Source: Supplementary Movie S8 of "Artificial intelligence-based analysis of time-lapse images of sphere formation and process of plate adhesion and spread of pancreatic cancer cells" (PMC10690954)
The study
The authors grow human pancreatic ductal adenocarcinoma cell lines, classed as epithelial or mesenchymal from earlier 2D work, as 3D spheres. They film sphere formation in low-attachment wells and, separately, the behaviour of ready-made spheres moved to normal culture plates, then measure areas with deep-learning software.

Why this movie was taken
It appears to belong to the second set. Cells (3,000 per well) were grown for 7 days in a low-attachment 96-well plate, and the sphere was then moved to a flat-bottomed normal plate in growth medium. The file does not name the line; from file order it is probably one of the mesenchymal lines (PANC-1, KP4 or MIA PaCa-2), but this is unsure. Single panel, greyscale transmitted-light view with no fluorescent marker described, 4x objective, one image every 15 min. The printed clock (read as hours:minutes) runs from 0:00 to 60:45. No scale bar is visible.

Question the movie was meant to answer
What happens to the sphere and its cells over time after transfer to a normal culture plate?

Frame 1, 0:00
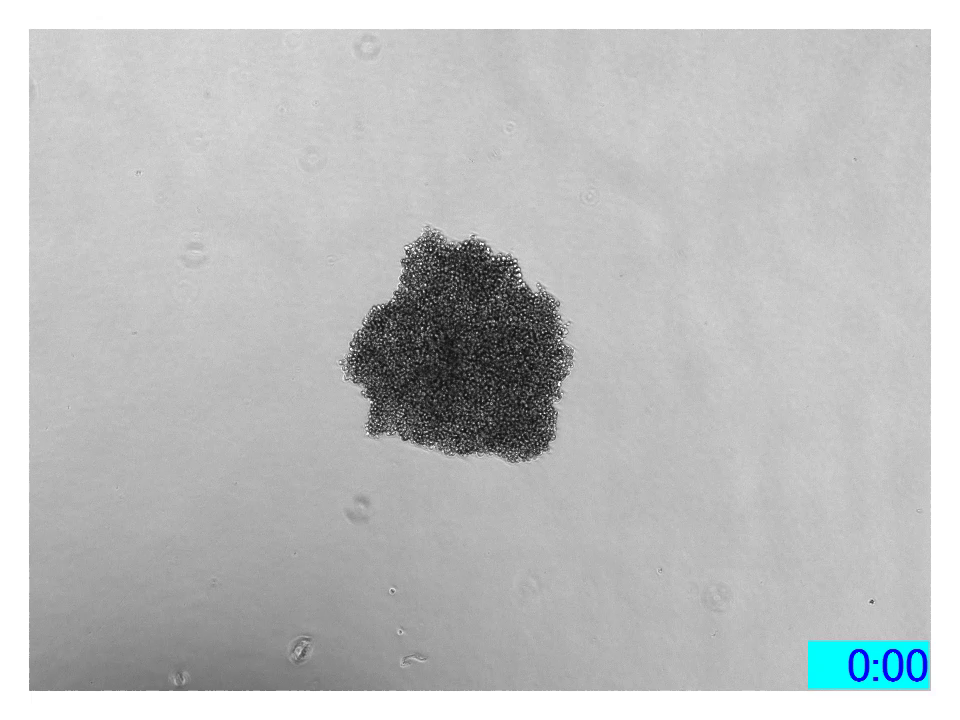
Pancreatic cancer cells that have spent seven days without a surface to grip, held together mainly by one another, have just been offered one. In such an aggregate, cadherins and cell-made matrix usually bind neighbours, and actomyosin contraction rounds and compacts the mass. Tissue-culture plastic coated with serum proteins offers a competing partner. In other cell types, integrins engage it, focal adhesions form, and Rac- and Arp2/3-driven lamellipodia pull the outer cells outward. The movie therefore tests whether cell–cell cohesion or cell–substrate adhesion wins, and whether cells leave singly, as mesenchymal cells often do, or as a connected sheet.

At the start the cells are still in their suspension state. They are rounded and individually distinguishable right to the border, and none has flattened or sent a visible protrusion onto the bare plastic around the mass. The aggregate is lobed and ragged rather than a smooth ball, so its cells have compacted only weakly; weak cadherin adhesion or low cortical tension could explain this, though handling during transfer may also have deformed it. The mass is dark because stacked, rounded cells scatter the transmitted light, so the slightly darker centre probably means greater thickness; it cannot by itself show a dead core. Whether any cells have begun to attach cannot be told yet.

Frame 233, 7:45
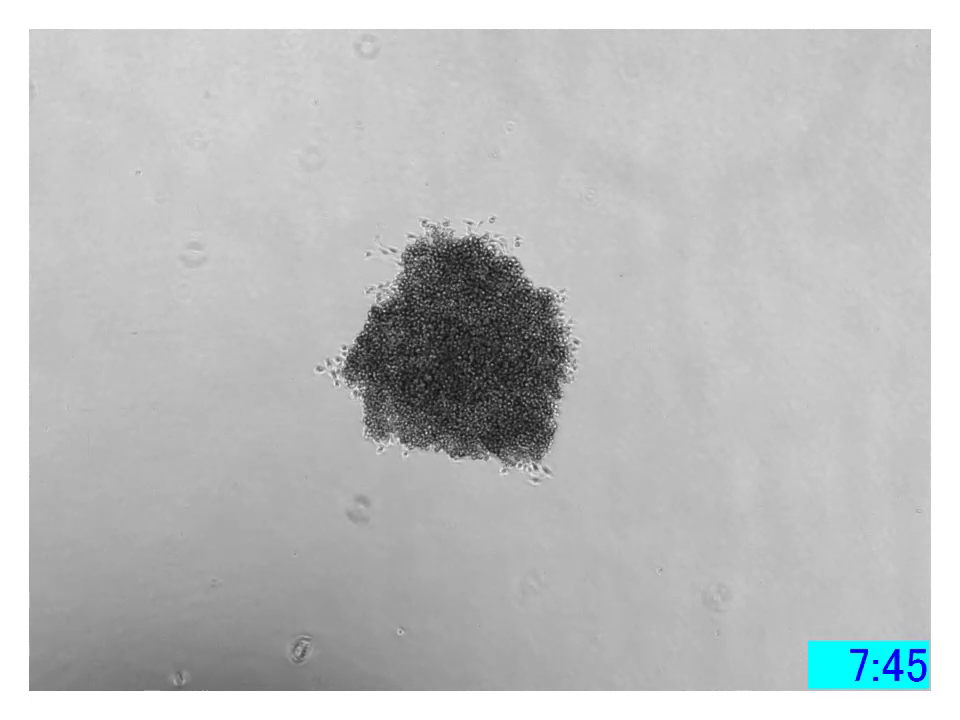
Cells at the rim have gripped the plastic and begun to crawl out, mostly one by one, so adhesion to the substrate is starting to beat cohesion at the edge. The overall outline barely changes at first, but the first contacts come quickly: within about an hour, cells at the lower corner spread a thin edge onto the plastic, and by 2:30 the top lobe and upper-left shoulder also send out protrusions. So short a lag probably covers integrin engagement and the actin rebuilding a rounded cell needs to spread. By 5:00 spindle-shaped cells project from several sides, and by 7:45 a sparse fringe surrounds much of the mass, with some cells separated by bare plastic.

Their elongated, outward-pointing shapes favour active migration over loose cells simply falling off, and gaps between them argue against a cohesive sheet. This fits a mesenchymal line, though it does not identify one. Migration supplies most of so early a fringe, but division already adds to it: off the upper-right shoulder one spindle rounds up near 6:00 and is a pair by about 7:00. The bulk keeps its lobed outline and nearly the same footprint; basal attachment may be holding it in place.

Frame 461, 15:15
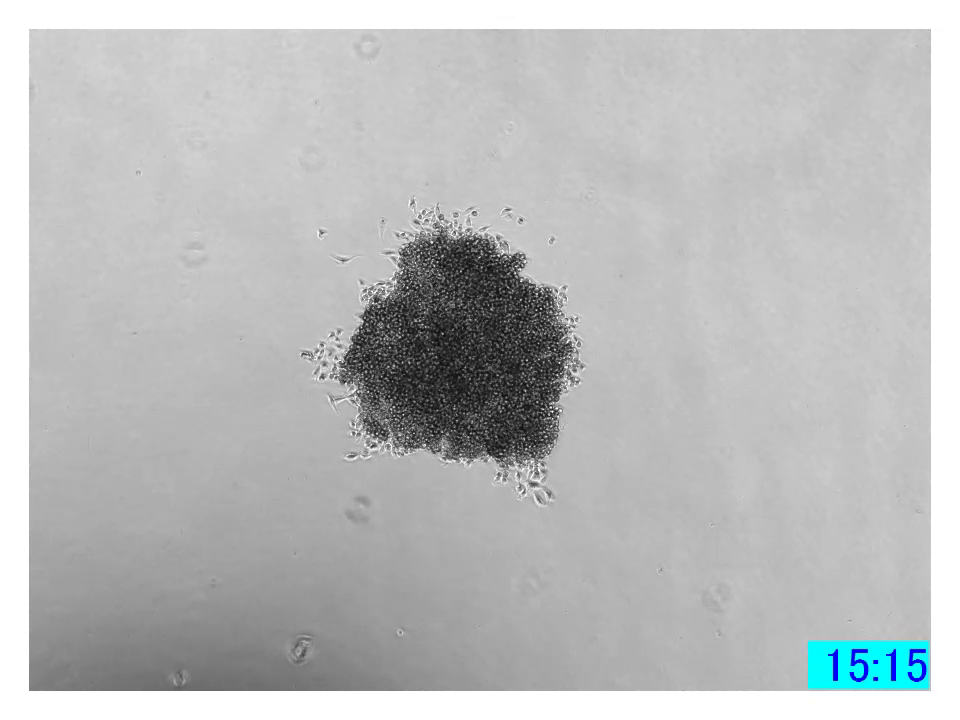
Cells at the rim keep turning from residents of the aggregate into independent crawlers, and several have now broken contact completely. Off the upper-left shoulder, spindle-shaped cells move steadily outward across bare plastic. The foremost travels only a few cell lengths from about 10:15 and later veers off its outward path, while another draws out a long, thin process. Changes of shape and direction like these indicate active crawling, probably lamellipodial protrusion coupled to rear contraction and adhesion release.

Cohesion is weakened, not abolished. At the left point and the lower corner, emigrants remain in loose groups that advance less far than the loners, and the lower group has spread into broader cells. They may retain contacts or simply be crowded at a shared exit. Some neighbours are probably sisters: in the left-point group a cell rounds up near 10:45 and is replaced by a close pair by about 11:00.

The footprint of the bulk grows only about 6%, so emigration involves a small edge population. Interior cells probably lack access to the substrate.

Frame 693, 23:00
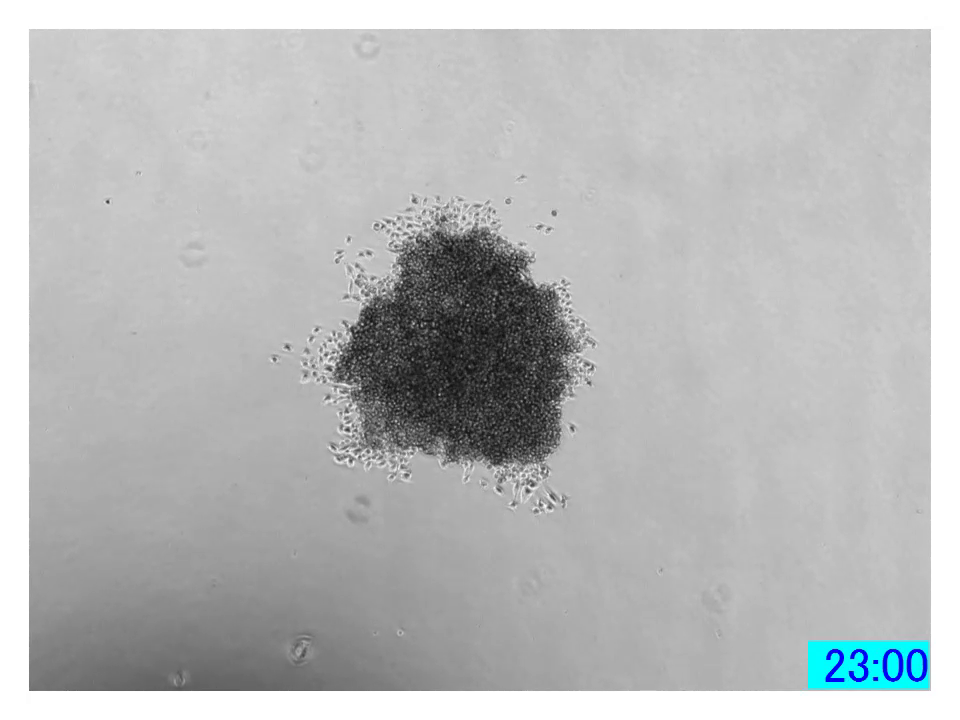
The cells on the plastic are now both recruited from the aggregate and dividing, so isolated emigrants are giving way to a crowded fringe. From about 19:15 the fringe thickens most visibly along the top, upper-left shoulder and lower-left margin, yet the foremost cells at the top advance little. At the left point, a few cells pull farther ahead. Supply therefore outpaces net advance, probably because crawlers reorient often instead of holding an outward course.

Division is plain among the loners. The foremost upper-left cell rounds up at 16:30, splits by 17:30, and its daughters spread and part by 18:15; its neighbour rounds up by 19:45 and is a pair by 20:30. Detachment from the aggregate has therefore not stopped the cell cycle. How much of the fringe comes from division cannot be counted in the crowd.

Crowding has not made a cohesive front: gaps remain between spindle-shaped and compact cells, favouring individual migration with transient contacts.

The bulk widens by about 5%, but the outer part of its lower-left lobe transmits more light and has lost a dark clump beside the growing fringe. Stacked cells there have probably descended or spread onto the plastic, although local rearrangement could also thin the lobe. Emigration may thus be starting to draw on cells behind the original rim.

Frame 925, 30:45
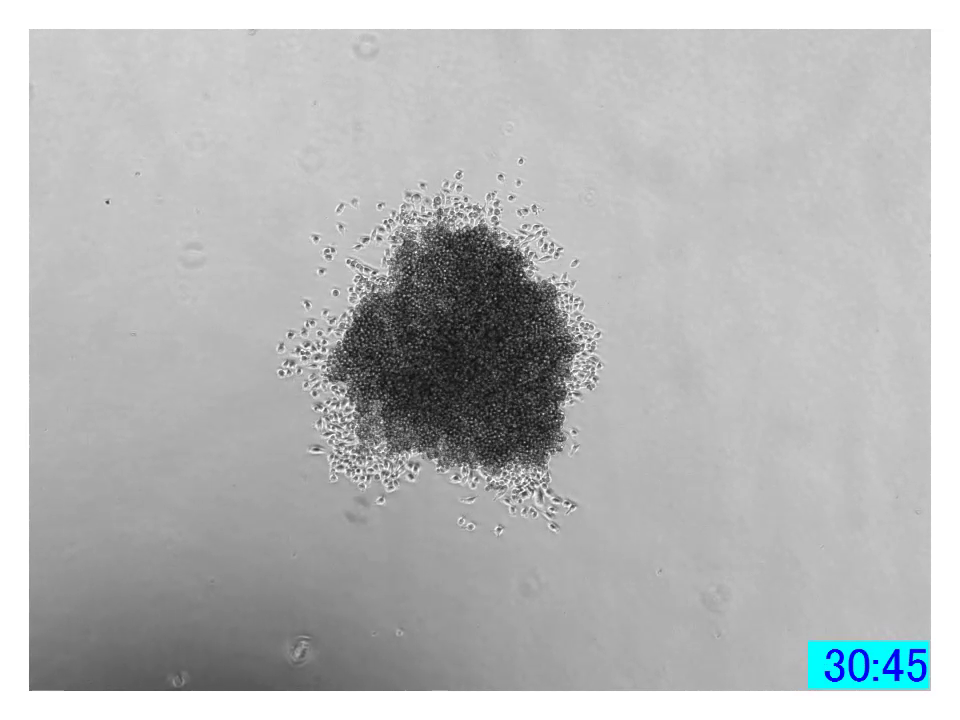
Emigration is now spreading outward as well as crowding: a dense inner fringe hugs the mass while its outermost cells scatter singly onto open plastic. Along the top and upper-left shoulder, loners move farther out and farther apart, most clearly after about 26:45, so the stalled advance noted earlier at the top has resumed. The upper-right flank, which had released only a few loners, now gives off a stream of elongated cells, and a few have separated below the lower margin. Cells pushed from behind and turning away from neighbours on contact (contact inhibition of locomotion) would probably produce this radial dispersal, though random crawling from a crowded source could too.

Pioneers also multiply where they are. The leading cell above the top lobe rounds up at 26:15, is a pair by 27:00, and its daughters move apart by 27:45. At least some of the rounded cells on the plastic are therefore dividing, though others could be poorly attached.

Progress is uneven. At the left point more cells catch up with the leaders, whose reach barely grows, and the right flank stays a narrow fringe.

The mass widens by another 6% even as it sheds cells. Its lower-left lobe stays thin at the edge, supporting recruitment from behind the rim there, but most of the interior becomes slightly more opaque, so the aggregate as a whole is not being hollowed out.

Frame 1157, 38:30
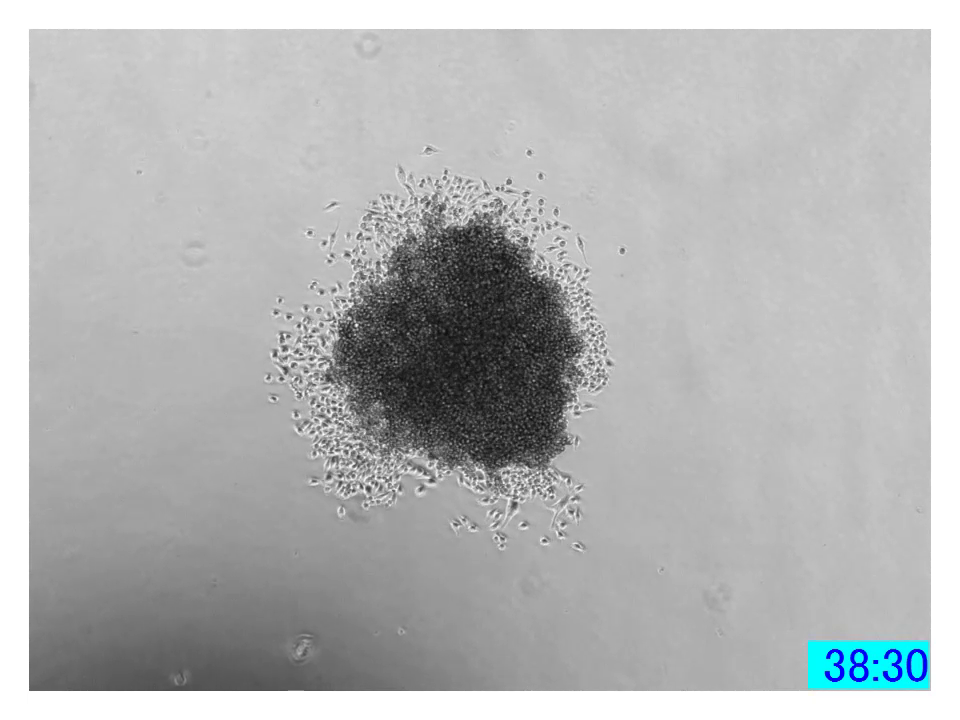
The cells just outside the mass are now filling in behind the pioneers, so the fringe matures from scattered loners into a broad, crowded belt. Supply again outpaces dispersal. The belt deepens along the top, upper-left shoulder and lower-left margin, while the outermost cells gain only a few cell lengths. Upper-left loners switch between compact and long spindle shapes with little net outward gain, as expected if protrusions form and retract without a lasting front–rear polarity. A few cells do get farther, off the upper-right flank and lower corner. At that corner, from about 32:00, two cells flatten into branched shapes several times larger than their neighbours. Their size suggests unusually large, perhaps polyploid, cells as well as strong spreading, but DNA content cannot be seen here.

Division helps fill the belt: the outermost cell below the mass draws in its processes near 35:00, stays round for about an hour and splits into two by 36:30, the rounding a cell in mitosis normally shows.

The aggregate is also loosening at its margin. Its left and lower-left edges grade into the belt, and from about 36:00 a small dark clump juts from the top lobe into the fringe, suggesting that some cells still shift together. The dark core persists and its footprint keeps widening, about 27% above the start, so most cells remain stacked.

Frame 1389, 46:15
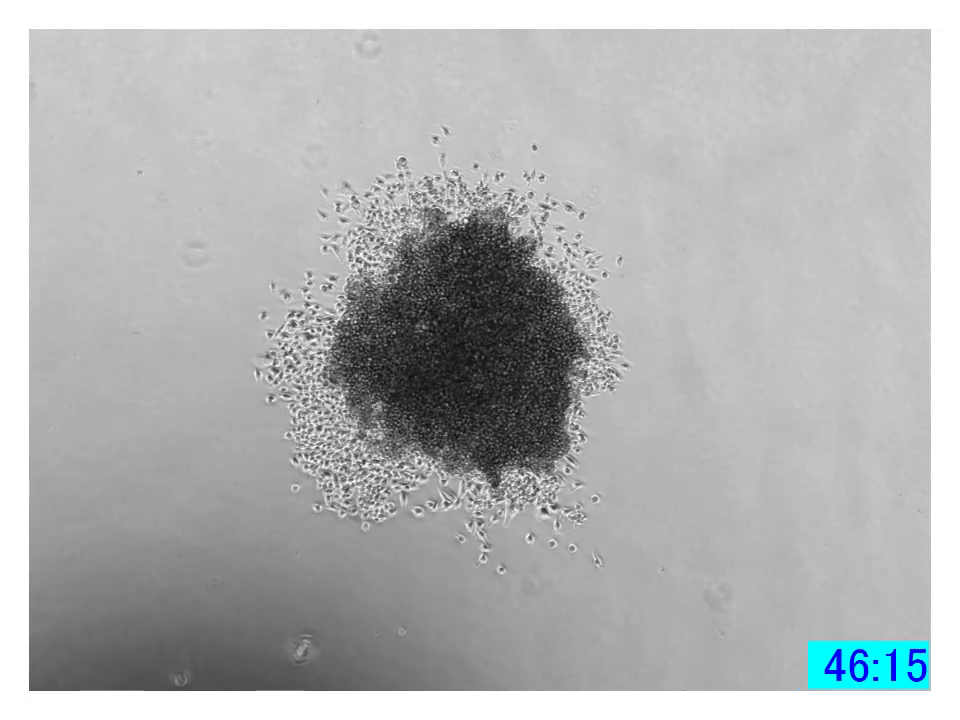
The cells on the plastic are now dispersing on nearly all sides while the aggregate and their own divisions keep supplying more, so the belt widens without becoming a sheet. Its outermost cells gain a few cell lengths at the top, left point and lower corner. The lower-left belt both deepens and spreads outward. The right flank, until now a narrow fringe, begins sending elongated cells outward, so its lag probably reflected local differences in attachment or release rather than immotile cells.

Rounding on the plastic is often mitotic. Above the top belt a lone spindle rounds up at 39:15 and is a pair by 40:00. At the lower corner one large branched cell rounds into a big sphere near 41:30, becomes irregular after about 42:30, and a cluster of about three round bodies then lies there. An abnormal division of a very large cell is likely, though neighbours could have joined. The other branched cell still spreads from the edge of the belt, and a large flattened cell again lies at the corner by 46:15, so such cells have not disappeared.

Release also stays partly collective. A dark clump lengthens from the lower margin and persists, and the top lobe becomes more notched, probably as crawling cells tug on neighbours still bound together. The core grows more opaque and its footprint is about a third larger than at the start, so two days of emigration have not depleted it; proliferation inside the mass is the likely reason, but this view cannot show it.

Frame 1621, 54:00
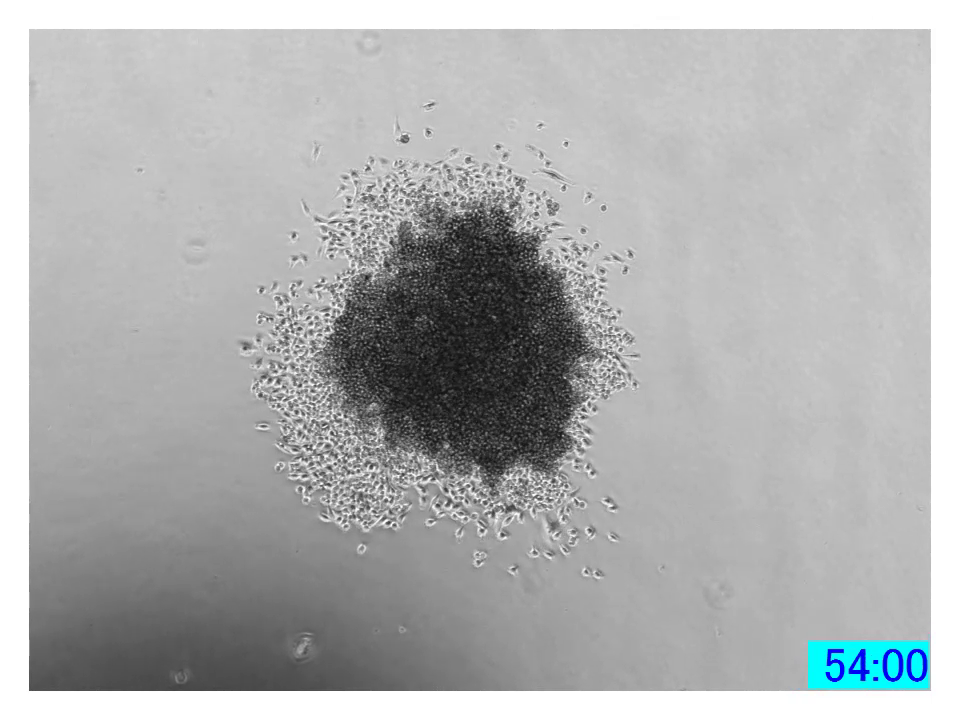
The belt is packing tighter and joining up around the aggregate, because release and division add cells faster than they scatter. Along the lower margin, emigrants fill much of the open plastic between the lower-left belt and the lower corner, and the top belt becomes denser. The outer limit moves only a few cell lengths at the left point, right flank and lower corner, consistent with crawlers that often reorient. A few loners at the top go farther, and several long spindles now lie off the upper-right shoulder, so strongly elongated, probably polarised cells still arise at the sparse edge. Even the dense belt keeps gaps, so crowding has not restored an epithelial-like sheet.

Division is now visible in several places at once. Off the lower corner, three rounded cells split one after another between about 46:45 and 48:15, and above the upper-right belt a loner becomes a pair by 48:15 whose members part by 49:15. Pioneers therefore seed their own small families beyond the reach of the aggregate.

The mass changes unevenly: its outer lower-left edge grades further into the belt, probably as stacked cells reach the plastic, while most of the interior, including the top lobe, becomes more opaque and the footprint grows by about 7%. The lower clump stays attached, showing that some cohesion survives.

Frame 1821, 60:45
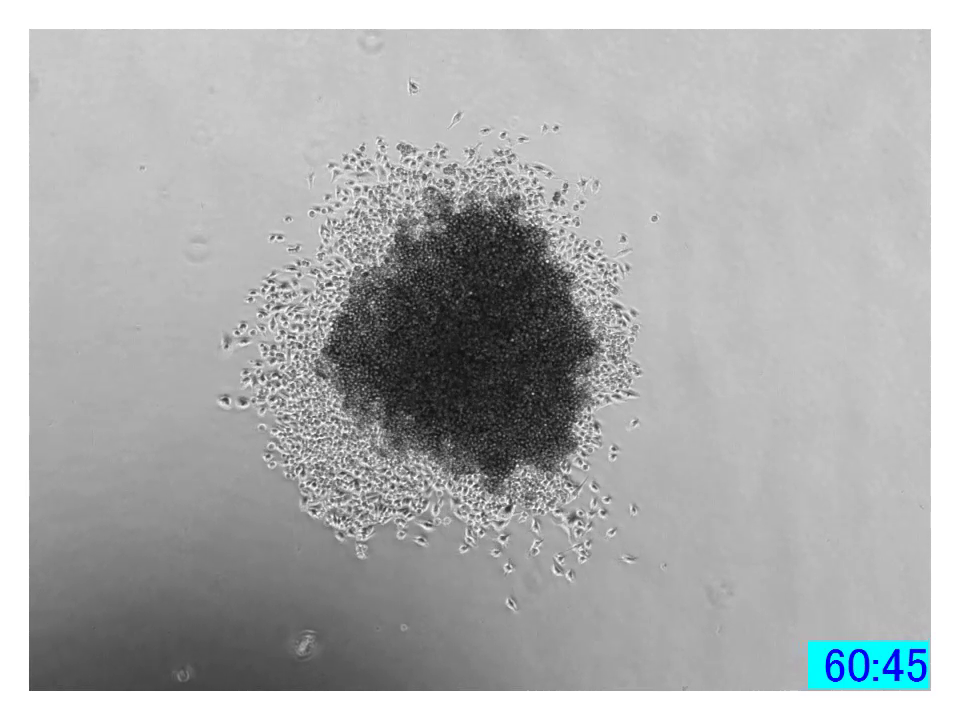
After 60 hours on plastic, cells at the rim still leave mostly one by one and divide once out, while cohesion keeps most of the mass stacked. The belt advances modestly at the top and left point. A few loners gain more ground: one at the top still leads, a compact cell lies well off the upper-right flank, and others are farther out at the left point and below the mass. The foremost cell below the lower-left belt rounds up near 57:30 and is a pair by 58:15. The longest spindle off the upper-right shoulder stays stretched for about four hours, then shortens by about 58:45, so strong elongation is probably a passing phase of crawling.

The lower-left edge stays thin and frayed, and small clumps jut from the top lobe, so release still draws on cells behind the rim. The lower clump stays attached. A large rounded cell at the outer edge of the top belt gives way after about 55:00 to a cluster of several small bodies; abnormal division, death or clustering could each explain it.

The sphere has thus become a persistent source surrounded by loosely touching, proliferating migrants, neither collapsing nor spreading as an epithelial sheet. This fits a mesenchymal line without proving it. Its dark footprint is now about one and a half times the starting area and its centre transmits less light, so growth probably more than replaces the cells that leave; its height and the health of its core remain unresolved.

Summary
The movie shows pancreatic cancer cells moving from a life held together by neighbours to one in which the plastic competes for their adhesion, and multiplying as they do so. At 0:00 the cells are rounded and loosely packed in a lobed aggregate. Within about an hour cells at one corner spread onto the plastic, and by 2:30 protrusions appear on several sides, probably as integrin adhesions and the actin machinery are rebuilt. By 5:00–7:45 rim cells elongate and crawl out, mostly singly, and by 15:15 several have separated completely. From about 19:15 cells are added faster than they disperse. By 30:45 a crowded inner fringe lies behind scattered pioneers, and by 46:15 cells are leaving on nearly all sides. Isolated emigrants repeatedly round up, split and part, from about 6:00 onward. At 60:45 a broad, gappy belt surrounds the mass, densest at the lower left. Emigrants switch between compact and spindle shapes, so their polarity is probably short-lived. The lower-left lobe frays into the belt, while cohesion keeps the thick core stacked. The dark mass does not shrink: its footprint ends about one and a half times its starting size.

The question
After transfer, the sphere attaches and becomes a lasting source of migrating, dividing cells. It neither disperses completely nor flattens into a sheet. The 0:00 and 15:15 frames show attachment and first escape; 17:30 and 40:00 show emigrants dividing; 30:45 and 46:15 show spread around the perimeter; 60:45 shows the belt and surviving core. The total area occupied by mass and belt roughly triples. The movie answers clearly what happens to the sphere's shape and its rim cells. It shows that emigrants divide but not how often, and division, death and viability inside the mass cannot be read. Another transferred sphere in the study flattens into a continuous, sharply bordered sheet over the same time, and one stays round without visible outgrowth, so individual exit is not simply what this plate does to any sphere. It fits a mesenchymal line, but the files do not name the lines.

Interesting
First, the dark mass grows by about half while losing many cells, and its centre becomes more opaque. Slumping alone should have made it thinner and paler, so growth inside the mass is the better explanation; piled-up emigrants may add at the edge. Earlier work found proliferating cells throughout spheres of mesenchymal pancreatic lines (PMC7990961). I am confident of the footprint, less so of the cause. EdU labelling, a division inhibitor and confocal height measurements would test it.

Second, emigration is uneven: the lower-left side, where the mass looks thinner early on, builds the densest belt while the edge of the mass advances least there; toward the upper right, the mass itself advances most. Thin regions may place more cells near the plastic, or cohesion may vary locally. I am moderately sure of the pattern. Repeat spheres with mapped thickness and E-/N-cadherin staining would test it.

Third, a few cells are far larger than their neighbours. At the lower corner one branched giant rounds up near 41:30 and probably gives rise to a cluster of about three. At the top, a large cell stays round from about 44:00 to 55:00 and then gives way to one of the small dark clumps seen in the belt at 60:45. Polyploid cells in prolonged or multipolar mitosis could explain both, but death or re-aggregation could explain the second. A nuclear label filmed at higher magnification would decide.

